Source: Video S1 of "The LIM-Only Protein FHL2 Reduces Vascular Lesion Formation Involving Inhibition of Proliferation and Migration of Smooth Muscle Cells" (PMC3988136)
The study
The authors compare wild-type mice and mice lacking FHL2 after carotid artery ligation, and study smooth muscle cells cultured from the aortas of both genotypes, to test what FHL2 does in vessel lesion formation and in cell behaviour.

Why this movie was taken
It is the wild-type member of a pair of scratch-wound movies; the other shows FHL2-knockout cells. Confluent mouse aortic smooth muscle cells were serum-starved for 48 h, scratched with a 100 µl pipette tip and stimulated with PDGF-BB (20 ng/ml in the caption, 25 ng/ml in the methods). Mineral oil was layered over the medium to prevent evaporation. Single panel, greyscale transmitted light (looks like phase contrast; not stated), no fluorescent marker mentioned. Images were taken every 10 min on a live-cell microscope; the assay ran for 48 h, but the time span of this file is not stated. No clock or scale bar is visible in the two frames supplied.

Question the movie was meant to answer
How do wild-type smooth muscle cells behave at and around the scratch after PDGF stimulation, and how far, if at all, does the gap close?

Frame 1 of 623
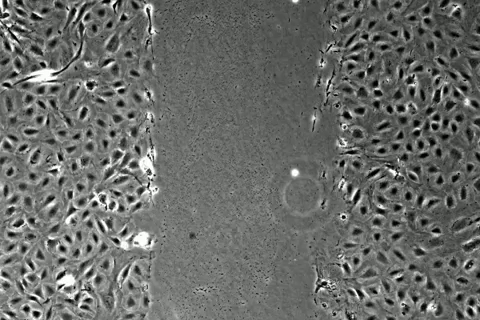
The aortic smooth muscle cells have just lost their neighbours along a strip of the culture and have not yet begun to refill it. On both sides they form a confluent sheet of mostly compact, polygonal cells with a few long spindles, while the scratch between them holds no attached, spread cells, only fine specks that may be debris or residues of cells and matrix. Bright, rounded or crumpled material along the torn margins is probably damaged cells and peeled-back sheet. No broad lamellipodia reach into the gap, so the margins still record the pipette tip's path rather than migration.

In an artery, these cells are normally contractile and largely quiescent. After injury, platelets and vessel-wall cells release PDGF-BB; from other work, it acts mainly through PDGF receptor-β, driving PI3K, Rac and ERK signalling that promotes actin-based protrusion, adhesion turnover and division. FHL2, present in these wild-type cells, is a LIM-only adaptor known to bind integrins and signalling and transcriptional proteins, so it could influence several of these steps.

Starvation should have lowered baseline proliferation, but PDGF is also a mitogen. Any closure could therefore combine migration, spreading and division, which the coming frames must help separate.

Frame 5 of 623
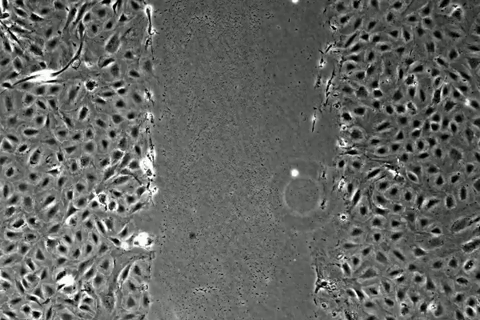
The smooth muscle sheet is still in the lag before migration: neither margin has advanced and no cell has entered the gap. Edge cells keep essentially the same outlines and positions, and the damaged material along the tear stays in place. The one local change I can pick out is a small rounded outline growing where a dark speck already lay, beside the long spindle deep in the left sheet. It could be a vesicle, a bleb or a membrane ruffle; it says nothing about closure.

A lag fits the biology. In other work PDGF receptors signal within minutes, but edge cells must still build protrusions, form new adhesions and loosen rear attachments before their bodies move, so signalling may be active here without showing in phase contrast. Division would take many hours longer after starvation.

The file repeats each image about three times: its 623 frames hold about 200 different pictures. If these are consecutive 10-min images, this interval is about 20 min and the whole file about 34 h, but neither is stated.

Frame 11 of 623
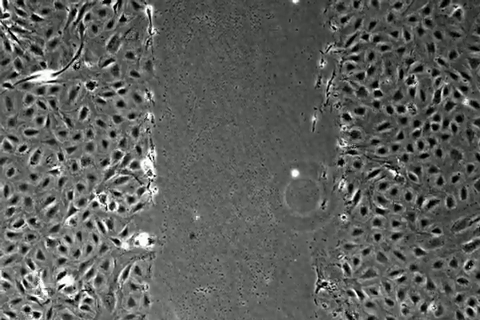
The smooth muscle cells are still in the lag phase. Along both margins they keep their positions and outlines, with no sustained lamellipodium entering the gap, and the torn material has not been displaced. PDGF receptors may already be signalling, but any response has not yet become net movement of the cell bodies.

The rounded outline beside the long spindle has shrunk to a small, dark, irregular spot. It has lasted several successive images, tens of minutes if these are 10 min apart, which is long for a single bleb, normally drawn back within a minute or two as cortical actin and myosin reassemble. A shrinking vesicle, repeated blebbing or a fragment of a dying cell is therefore more likely.

Deep in the left sheet, an irregular bright patch has appeared over cells that were flat before, having first shown at the border of the field. It lacks the smooth, round outline of a mitotic cell, so it is more likely drifting debris than PDGF-driven division. The new speck in the gap is likewise probably debris, as it has no spread cell body.

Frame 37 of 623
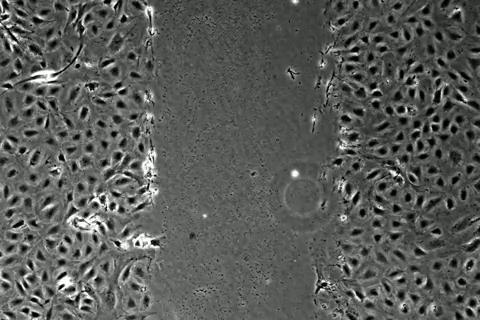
The smooth muscle cells are making their first protrusion into the gap, although neither sheet has advanced. On the right margin one edge cell spreads a thin, veil-like lamella onto the bare surface around the middle of the interval, then replaces it with a narrow process pointing into the gap while its body becomes tapered. Actin assembly is thus already pushing at a free edge, while most other cells keep their shapes and neighbours. If images are 10 min apart, this comes one to two hours into the file.

Loose material also moves. The irregular bright patch deep in the left sheet has shifted toward the margin across several cells, quickly at first and then slowly, leaving intact flat cells where it lay. That favours a detached fragment of cell sheet or matrix carried by the medium rather than a detaching resident cell. The branched dark body in the gap first appears bright and blurred above the focal plane, then sharpens, so it is probably debris that settled out of the medium.

On the left margin, one rounded, bright mass has become less bright and more irregular, with a dark tip toward the gap. Damaged cells may be flattening and re-adhering there, but collapse or loss of dead material would look similar.

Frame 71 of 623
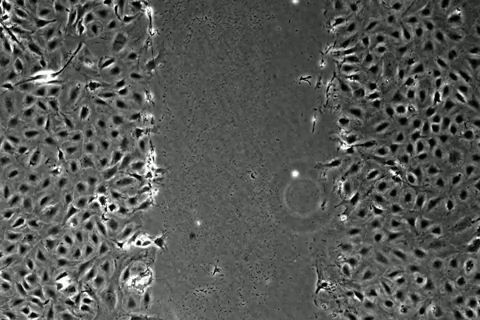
The smooth muscle cells are leaving the lag phase: individual edge cells now probe the gap while the sheet as a whole has barely advanced. On the left margin, the dark cell tipping the damaged clump gradually grows a spiky, spread outline beyond it, short processes appear higher along the same edge, and the uppermost edge cell spreads a pale front past the tear. On the right, the cell that protruded first lengthens its narrow process further. This fits actin protrusions finding free substrate and forming new adhesions, probably with PDGF receptor-to-Rac signalling upstream. The spreading tip favours a living cell at that clump, though not revival of its damaged neighbours.

The bright patch keeps sliding and refolding along the left sheet, leaving intact cells behind, as a loose fragment would.

The branched body in the gap changes shape and shifts toward the right margin, while a second has appeared lower down. The second also came in blurred before sharpening into focus, so both are best read as pieces sinking out of the medium and turning in it, not as crawling cells.

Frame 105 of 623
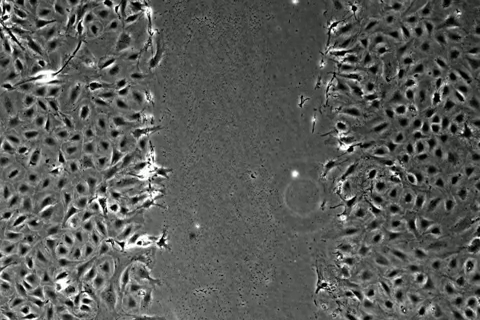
The smooth muscle cells are moving from scattered probing to a broader edge response: many front-row cells on both margins now hold spiky processes over the gap. On the left, cells behind the bright torn material have stretched toward the free space, so leading edges seem to be pulling out cell bodies that remain anchored among neighbours. The uppermost left edge cell instead draws its spread front into one long process that runs along the tear, parallel to the margin. Rac-driven actin assembly and new adhesions probably push these fronts, while slow release of rear adhesions limits travel. The cell tipping the damaged clump reshapes its spikes but hardly advances. Net closure is still slight, and with no clear daughter pairs at the edge, protrusion and elongation explain it better than division.

The bright fragment slid off the sheet and quickly left the field, confirming it was loose; a cell it had covered now extends processes into the gap.

The lower branched body also left, moving steadily the same way, and the upper one shifted in that direction later, as suspended debris carried by the medium would.

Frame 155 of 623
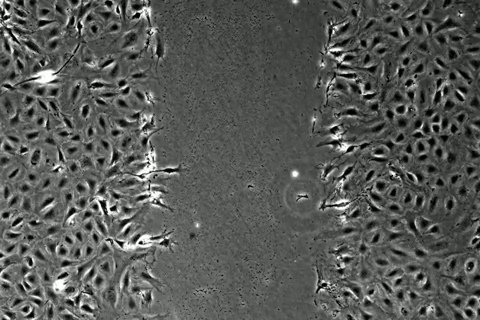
The edge smooth muscle cells are now starting to move their bodies, not just their processes, though only a few do so and the gap stays nearly full width. The uppermost left edge cell clears the tear first, but only by about one cell width; it then lies along the margin, trailing a thin tail. Lower on the left, another cell first pushes out a tapered front, then its dark body follows past the torn material while a long thin tail still reaches back into the sheet. That sequence fits front adhesions taking the load and myosin pulling the body forward, with slow rear release. Neighbours lag, suggesting loosely coupled, individual migration rather than a tightly joined advancing sheet.

On the right margin, one edge cell abruptly becomes bright and rounded while keeping its process toward the gap, then lengthens into a spindle pointing there. This could be contraction and re-spreading, or mitotic rounding, but I cannot resolve two daughters. Another nearby cell extends a front more gradually.

The upper branched body travels parallel to the margin, faster than any edge cell and tumbling as it goes, as drifting debris would.

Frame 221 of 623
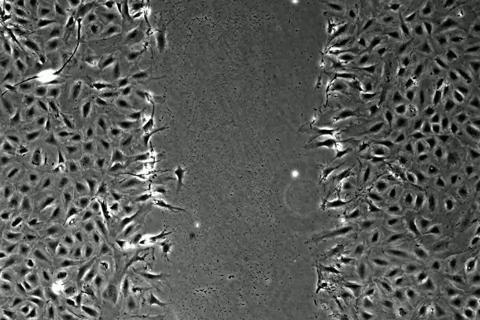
The edge smooth muscle cells are now making fuller migration cycles, but singly, and the gap stays nearly as wide. The left-margin leader first broadens its front, then draws its body forward and thins its long tail to a beaded strand that still almost reaches it. It ends as a compact, spiky body with a new process running parallel to the margin. Rear adhesions are probably giving way under myosin tension, and the cell has changed its direction of protrusion before fully parting from the sheet. The uppermost left cell also lies along the margin and slips along it rather than outward. Other left-edge cells still stretch into the gap.

On the right, two adjacent cells bring tapered bodies past the torn material and another slowly lengthens into the gap. The cell that had brightened and rounded flattens into one darker spindle with no visible daughter, so contraction and re-spreading now fits better than mitosis.

The branched body and a small curved speck, which had rested in the gap until now, travel along it on roughly parallel paths, and the branched body leaves the field unchanged in form. Shared motion without any spread cell body marks both as drifting debris.

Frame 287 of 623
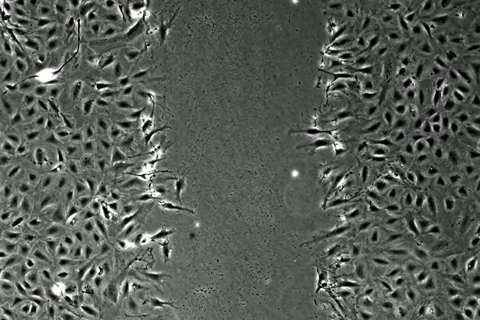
The edge smooth muscle cells keep advancing one by one, with no collective front forming, so the gap narrows only where single cells protrude. On the right margin, the upper cell of the adjacent pair goes furthest: its thin front lengthens into the gap and its dark body follows, while the lower one advances less. The slowly lengthening cell below them also gains ground. On the left, a spindle beside the torn material pushes its tip and body outward, and a lower edge cell grows a tapered process.

The left leader's tail now parts from it, leaving a shortened strand at the margin, and the cell elongates and slips a short way parallel to the edge. PDGF dissolved throughout the medium can stimulate motility but probably gives little direction. Yet the leader is not wholly alone: a margin cell has extended a second, broader process as far as its flank, so loss of neighbours alone may not explain the turn.

Cells deeper in the sheet largely hold their places, and I see no clear division. Front-row elongation and migration therefore still explain the small gain in coverage.

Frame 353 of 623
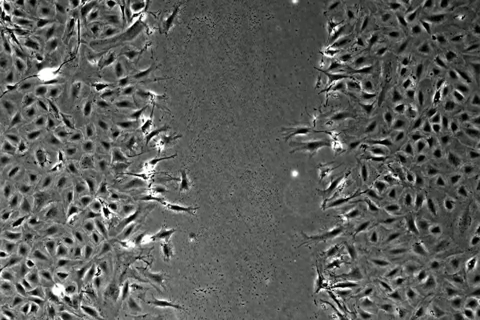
The smooth muscle sheet is now recruiting new leaders through the torn margin, while the gap remains wide. On the left, a cell emerges early in the interval beside another bright clump, higher than the one noted before, and quickly fans out spikes, then mainly reshapes its front. Just below it, another cell extends a slender process past the same torn edge. The debris therefore does not seal the edge, though cells may need to find a path around or beneath it.

On the right, the upper cell of the pair brings its body well forward behind a branching front, leaving a thin tail at the margin; its lower neighbour follows. The long spindle below them stalls, its front fraying rather than advancing, probably as protrusions compete or adhesions fail to hold.

The left leader shortens into a spiky shape and then stretches parallel to the margin, with little outward gain. The strand at the margin lengthens and bends until it touches the leader again, so contact with the sheet returns without restoring outward travel. The dark cell that tipped the lower clump has also turned parallel to the margin and drawn away from its clump. Repeated reshaping without steady travel fits weak polarity. I see no clear divisions.

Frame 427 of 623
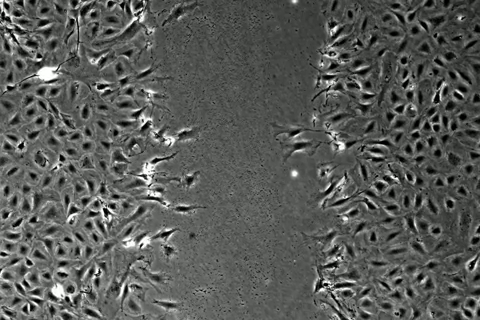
The smooth muscle leaders are consolidating their lead, but few followers fill the space behind them, so the gap narrows mainly opposite individual cells. On the left, the cell beside the damaged clump carries its body outward behind a spiky front, and part of the bright material shifts with it while a darker cell stretches behind. Adhesions at the front probably bear enough actomyosin traction to drag loosely attached remnants, although the bright part could be the cell's own raised rear. The damaged material can therefore yield as well as be bypassed.

On the right, the lower cell of the pair broadens its front and draws in its rear, nearly catching the upper cell. The frayed spindle still stalls. The separated left leader gains a little ground outward, so its loss of polarity was not permanent.

A few rounded outlines within both sheets could be cells preparing to divide, but I see no convincing daughter pairs. Migration and elongation still account for the visible gain.

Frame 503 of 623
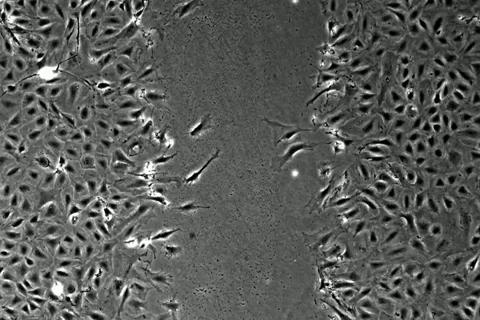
The leading smooth muscle cells are now breaking their links to the sheet and crossing as individuals, so the gap between the nearest facing cells narrows from about two fifths to about three tenths of its first width but stays wide elsewhere. The left cell beside the upper damaged clump moves away and opens bare space behind it. The bright clump, which shifted outward with it earlier, now stays put, so whatever linked them has let go.

The left leader repolarizes: its compact, spiky body first sends out one long oblique front, then slides forward, leaving a margin cell's thin process that ends short of its rear. One dominant protrusion probably suppressed the others, letting rear adhesions release under myosin tension. Its oblique path fits motility stimulated by PDGF without a strong directional cue.

On the right, the upper leader lengthens its front while its body lags; the lower one bends and gains a little ground. A few edge cells emerge behind, but no sheet follows. Some rounded outlines persist without dividing, which weakens the mitosis reading, so migration still explains the gain.

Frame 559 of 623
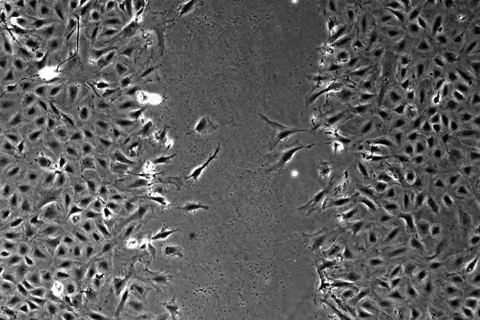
The leading smooth muscle cells are now pausing and reshaping as much as crossing, so the gap narrows little further. On the left, the cell that left the damaged clump changes from a compact spindle to a broad, flat shape with almost no travel. It has probably lost its dominant front and spread its adhesions around the edge. The oblique leader lengthens slightly and mostly stalls, while a spindle below draws in its rear without extending its front.

On the right, the upper leader broadens its forked front and then brings its body forward. Its lower neighbour straightens and gains a little ground. The long-stalled spindle stays frayed, while a different edge cell just above it pushes a two-pronged tip further into the gap. Few followers fill the space behind them.

Late and abruptly, a left-edge cell pulls in, passes through an hourglass outline and becomes very bright and rounded, with two joined lobes. This could be contraction, detachment, death or mitosis; part of the inner lobe is torn material already there, so two lobes alone do not show daughters. Elsewhere I see no clear division, so migration and spreading still explain the gain.

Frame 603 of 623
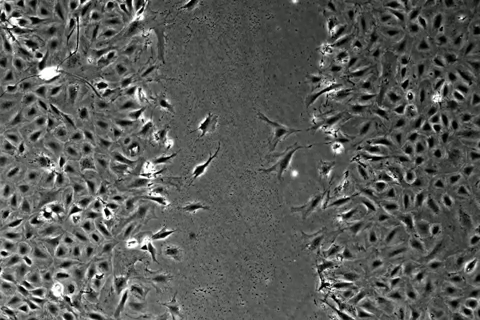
Smooth muscle cells are now dividing as well as migrating. The bright, two-lobed site on the left margin resolves into two dark bodies joined by a thin bridge, which then part; the outer one becomes a spiky cell facing the gap, while the inner stays small beside the torn material. That makes mitosis the best reading there. Deep in the left sheet, a broad flat cell rounds into a bright ball, elongates, pinches and flattens into what look like two daughters. The dark band at its centre early in rounding lies along the later division axis, so it is not convincing as a chromosome plate, which should lie across it. This timing, roughly 30 h into the file if images are 10 min apart, fits PDGF driving starved cells back through the cell cycle, but two events cannot show that PDGF caused them.

Division adds little coverage: one pair stays inside the sheet. The gap remains wide as leaders mostly reshape. The broad left cell contracts into a compact, spiky form, the oblique leader draws in its rear, and on the right the lower leader fans its front while the edge cell above the stalled spindle extends its tip. A right-sheet cell becomes persistently bright and ragged without visible daughters, possibly dying.

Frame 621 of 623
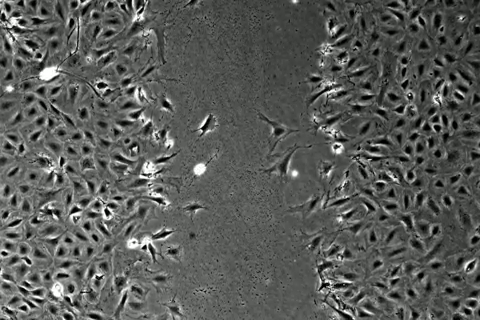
An isolated leader stops crawling and rounds up in open space, so the cells nearest to closing the gap are not all still migrating. The left oblique leader holds its spindle shape for more than half the interval, then abruptly thickens, brightens and becomes a compact ball, leaving thin strands along its former long axis. That fits mitotic rounding, in which cells release most adhesions, stiffen their cortex and stay tethered by retraction fibres. Without a visible chromosome plate or daughters, contraction, detachment or death remains possible. Deep in the left sheet, another site becomes bright and rounded, equally unresolved.

Elsewhere the leaders mainly reshape: the compact left cell sharpens its outline, and the upper right leader's tail shortens toward its body.

With almost no movie left, the gap remains largely open. These wild-type cells, stimulated with PDGF, mostly entered as loosely coupled individuals, and the few visible divisions added little. Without knockout or unstimulated cells here, FHL2's contribution and PDGF's share cannot be judged.

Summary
Scratching gives the edge smooth muscle cells a free side, and PDGF-BB probably drives actin protrusion there, with myosin pulling bodies forward as rear adhesions release. Times are frame numbers; the 623 frames hold about 200 different images, which would span about 34 h if they are consecutive 10-min images.

The margins hold still through frame 11. One right-edge cell spreads a veil and then a process into the gap by 37, by 71 several edge cells probe it, and by 105 many front-row cells hold processes over it. Bodies first clear the tear between 105 and 155. By 221 the left leader protrudes parallel to the margin; its tail parts soon after, and it regains outward polarity only after 427. More leaders emerge past the torn material from 287 to 427, and several cross as individuals by 503. After that, leaders mostly pause and reshape.

Division appears late: two likely mitoses between about 553 and 603, neither adding much coverage. By 621 one leader has rounded up in open space. Cells deeper in the sheets largely keep their places, so migration, elongation and spreading explain most of the gain.

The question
The movie answers the descriptive question clearly for this field: wild-type cells protrude, elongate and enter singly, but do not close the gap. From frame 1 to 621 the open area falls by only about a fifth. The nearest facing leaders narrow the gap to about three tenths of its width at 503 and roughly a quarter at 621, while most other levels keep about 70 to 95%. Frames 37 and 71 show the end of the lag, and 221 to 287 the first full separation.

It answers only partly how fast, since the image interval in the file is unstated. By itself it cannot assign the behaviour to PDGF or FHL2. In the companion knockout movie, with a similar number of different images (about 194), both sheets advance along their length and cells meet across most of the scratch. That contrast fits slower closure with FHL2 present, but one field per genotype gives no measure of variability, and neither movie lacks PDGF.

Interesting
1. The left leader turns parallel to the margin (221) before its tail has fully parted, is touched again by a strand from the margin (around 300), then crosses obliquely (503). Two other left-edge cells also come to lie along the margin. Uniform PDGF may give little direction, but contact with the sheet did not restore it. The behaviour is clear, the cause uncertain. Track isolated and attached cells, with N-cadherin blocked or PDGF given as a gradient.

2. That leader rounds up in open space (621), leaving fibres along its former axis. Cells may stop migrating to divide, perhaps helped by low crowding. Mitosis is plausible, but death or detachment is not excluded. Film longer with a histone and cell-cycle reporter, and compare division in isolated, edge and interior cells.

3. The long spindle deep in the left sheet draws its body into a bright, compact mass while keeping very long processes (71 to 621). It may be a different smooth muscle state, a contaminating cell type or a stressed cell. The shape change is clear, the identity a guess. Stain for smooth muscle myosin, fibroblast and neural markers, with a viability dye.

